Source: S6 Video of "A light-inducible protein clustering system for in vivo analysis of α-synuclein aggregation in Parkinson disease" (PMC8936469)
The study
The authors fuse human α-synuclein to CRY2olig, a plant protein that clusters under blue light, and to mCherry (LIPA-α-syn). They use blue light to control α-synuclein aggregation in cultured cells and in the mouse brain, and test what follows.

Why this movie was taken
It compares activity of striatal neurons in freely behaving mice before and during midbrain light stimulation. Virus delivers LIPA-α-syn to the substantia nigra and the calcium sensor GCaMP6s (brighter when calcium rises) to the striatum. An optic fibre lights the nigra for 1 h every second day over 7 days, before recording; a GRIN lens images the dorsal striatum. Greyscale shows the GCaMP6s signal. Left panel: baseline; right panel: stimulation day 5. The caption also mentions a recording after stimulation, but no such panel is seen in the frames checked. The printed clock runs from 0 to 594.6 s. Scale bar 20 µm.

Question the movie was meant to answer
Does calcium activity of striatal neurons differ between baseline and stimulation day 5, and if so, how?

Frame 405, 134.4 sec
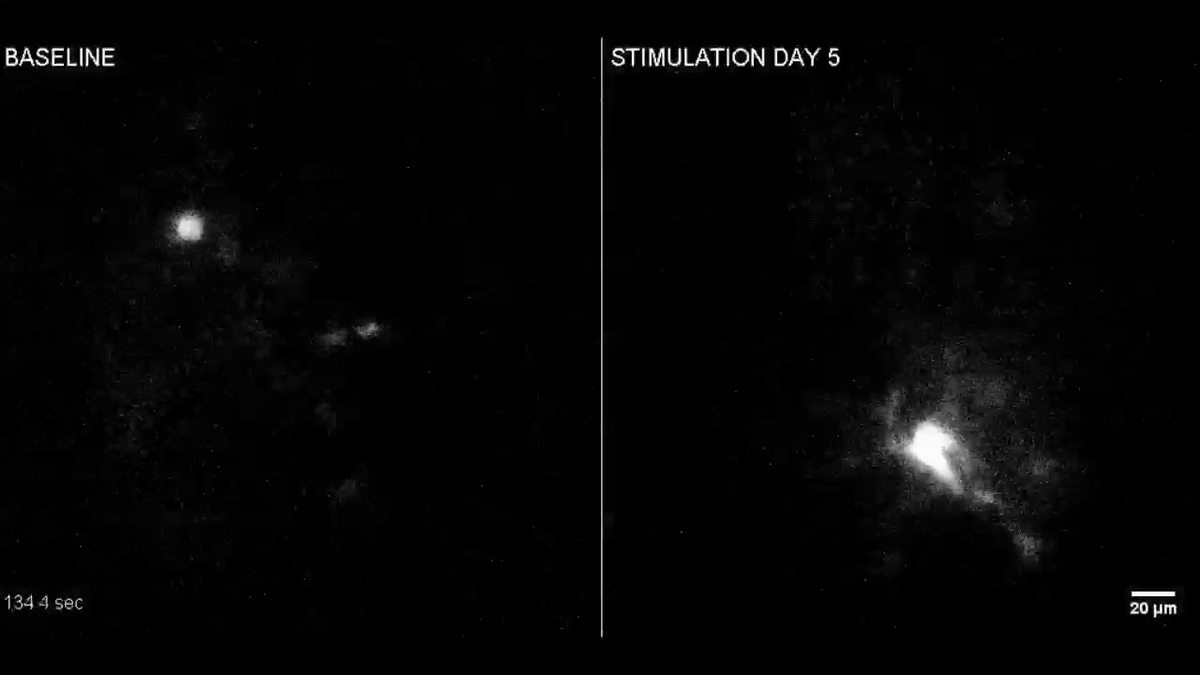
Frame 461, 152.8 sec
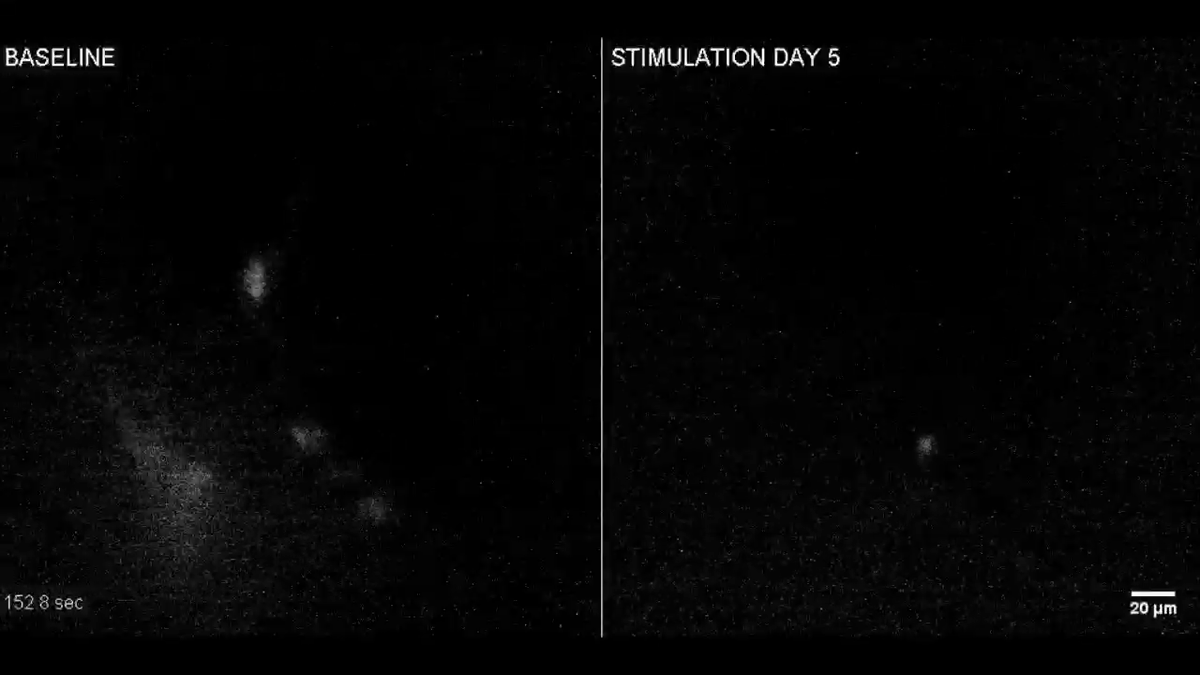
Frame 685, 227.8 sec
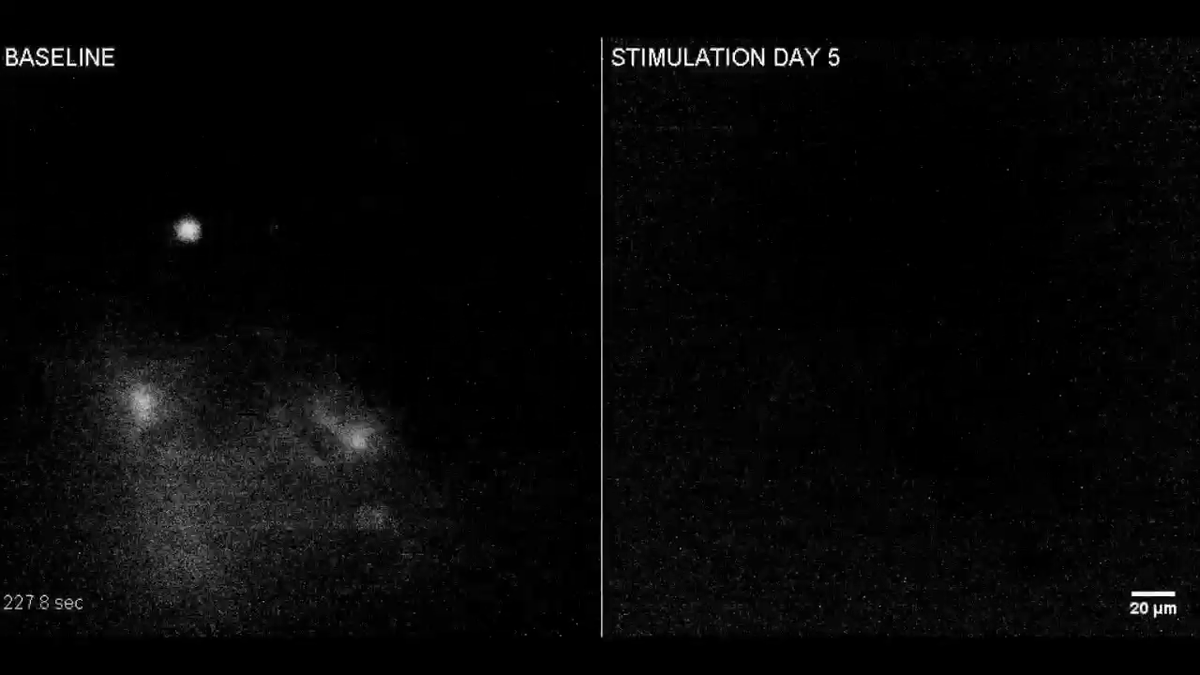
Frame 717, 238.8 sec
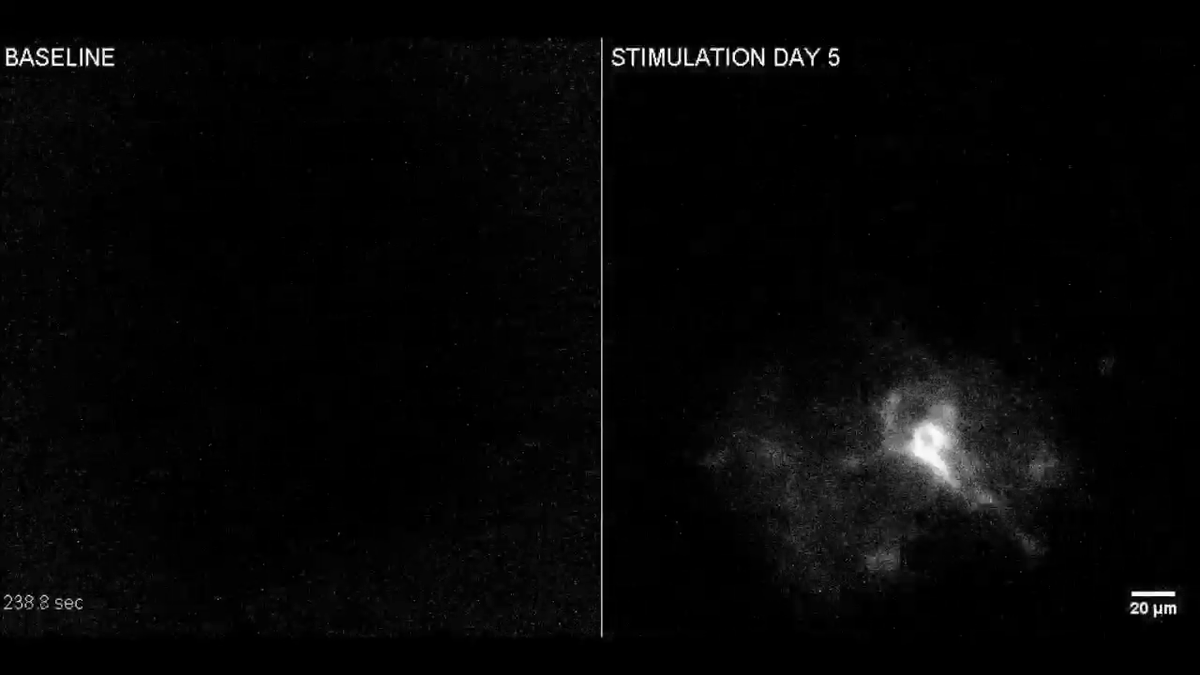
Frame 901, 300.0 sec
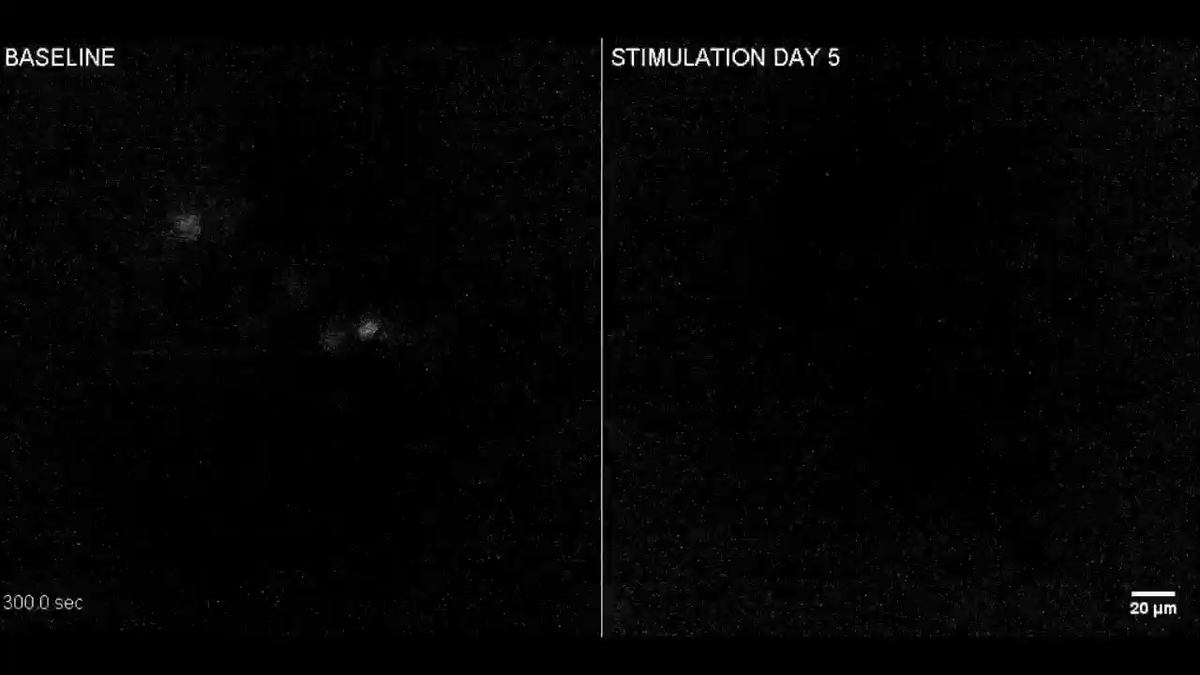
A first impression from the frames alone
The dominant day 5 neuron and a reused baseline neuron may be the same cell. Seen: at 451.8 s the baseline lower neuron lies within roughly 10 µm of the place in the field that the branched neuron occupies on day 5 (for example 134.4 s), and both send a process in the same direction. A small baseline body about 65 µm along that direction (75.6 and 460.2 s) has nearly the same relative position as the far-end body on day 5 (30.2, 94.6 s). Known: an implanted GRIN lens usually returns to nearly the same tissue. Inference: two matching landmarks raise the chance that one neuron is visible in both sessions. It would then fire in episodes spread over the baseline recording (about 175-210, 347, 384-400, 452, 577-590 s), but mostly before 157 s on day 5. The notes treated the sessions as unmatched, and a within-cell comparison would be much stronger. Other cells do not align as clearly, so this is tentative.

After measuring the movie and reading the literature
Same branched striatal neuron probably filmed in both sessions
The bright branched neuron that dominates the day 5 recording is probably the same cell seen in the baseline recording, because the lower part of the field lines up after a shift of about 8 µm, although its fine branches match in only some of its firing episodes.

First, what could not be shown. The movie has no depth or static tissue image, so one cell cannot be told finally from two stacked cells. The cells in the upper field do not align with the shift that fits the lower field (2 of 15 points), and the fine branches match in only a minority of frame pairs (14 of 40).

An implanted lens should look at nearly the same tissue on each visit. The first reader suspected that the branched neuron of day 5 was also the baseline neuron. The two somata lie about 7 µm apart and the two far bodies about 6 µm apart in the same direction. Because these landmarks suggested the match, I removed them. The remaining lower field still registers at 12 and 15 pixels with correlation 0.48, against at most 0.27 in 60 rotated or mirrored images, and 5 of 22 points match where 1.7 are expected. Three lower blocks agree on the shift, each above its null only narrowly. The upper blocks prefer a further 20 pixels or so, but only one of three clearly beats its null, so a stretch of the field is a guess.

The branches give moderate support. In a baseline frame chosen because its branches are visible, they match three of three day 5 frames at zero rotation (0.36 to 0.48 against at most 0.32). In unselected peak frames, zero rotation wins 14 of 40 pairs, where about 2 are expected, and the average over episodes gives 0.32 against 0.25. The same cell is therefore likely, about 85%, but not proven.

The beaded process is shared or ambiguous. It signals in 4 of 7 far-body episodes in which the dominant soma is silent, yet it is also strong when the dominant neuron fires and the far body is weak.

For biology the match says little. The neuron fires across baseline but mostly before 155 s on day 5, with similar peak size and no less total activity. The whole field falls quiet together and 8 of 8 matched pairs follow. A field-wide change such as behavioural state is at least as likely as an effect of α-synuclein on this cell; neither was tested, and this is one mouse.

The paper plots the early-only activity in S10A, does not describe matching cells in the passages read, and seems to show the same constellation in Fig 5C (by eye). Following striatal cells across days is established. What remains is a useful check on this published movie.

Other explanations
1. Two different cells that happen to lie close together: about 10%. For: no depth, 26 of 40 branch pairs do not favour zero rotation, many upper cells unmatched. Against: lower neighbours align at the same shift; 14 of 40 pairs is well above chance.
2. Alignment from fixed camera pixels or field outline: about 3%. For: pixels and outline are shared. Against: camera pixels would align at zero shift; high-passed rotated or mirrored images do worse. A null that keeps the outline but moves cells (jitter) was run on points only, p=0.016 in the lower field.
3. One recording shown twice: under 1%. Activity differs completely.
4. Timing change as an effect of α-synuclein on this neuron: untested. On day 5 the whole cell area falls quiet after about 150 s (2.1, 1.4, 0.7% in the first three 50 s bins, then 0-0.3%), and the active fraction falls in 8 of 8 matched pairs. Behavioural state or a recording condition is at least as likely; there is no behaviour trace.

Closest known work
PMC11057506 (passages opened) is nearest: microendoscopy of striatal neurons in freely moving mice, same cells registered over days and weeks by CellReg (same-cell probability >0.5, centroids <14 µm). Same: matched striatal cells, variable recruitment of single cells. Differs: no α-synuclein. What is left as new: only that this particular published pair of sessions can be partly matched.
PMC12590872 (passages opened): two-photon tracking of striatal projection neurons across learning days, head-fixed.
PMC9142684 SCOUT (passages opened): cell tracking under non-rigid shifts, a method for the problem suspected in the upper field.
PMC8643497 (not opened, abstract opening only): cortical activity in an α-synuclein seeding model.
PMC8936469 (source paper, passages opened).

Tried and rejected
Single rigid shift for the whole field: fails (7 of 37 points, p=0.11; upper field 2 of 15, p=0.77). Smooth stretch over the whole field: not established, 1 of 3 upper blocks clear, one tied, one failed. Branch match in every episode: rejected, 14 of 40 pairs. Branch test from the selected frame as the strongest evidence, as in my first draft: withdrawn. Beads as a process of the far body alone, also in my first draft: withdrawn. Zero shift from camera pixels: rejected. Baseline body (282,375) as the day 5 upward process: not accepted, the baseline neuron has its own upward process. Day 5 body (189,225) as the baseline round body (186,186): plausible, not established. Cell type: not attempted, no marker.

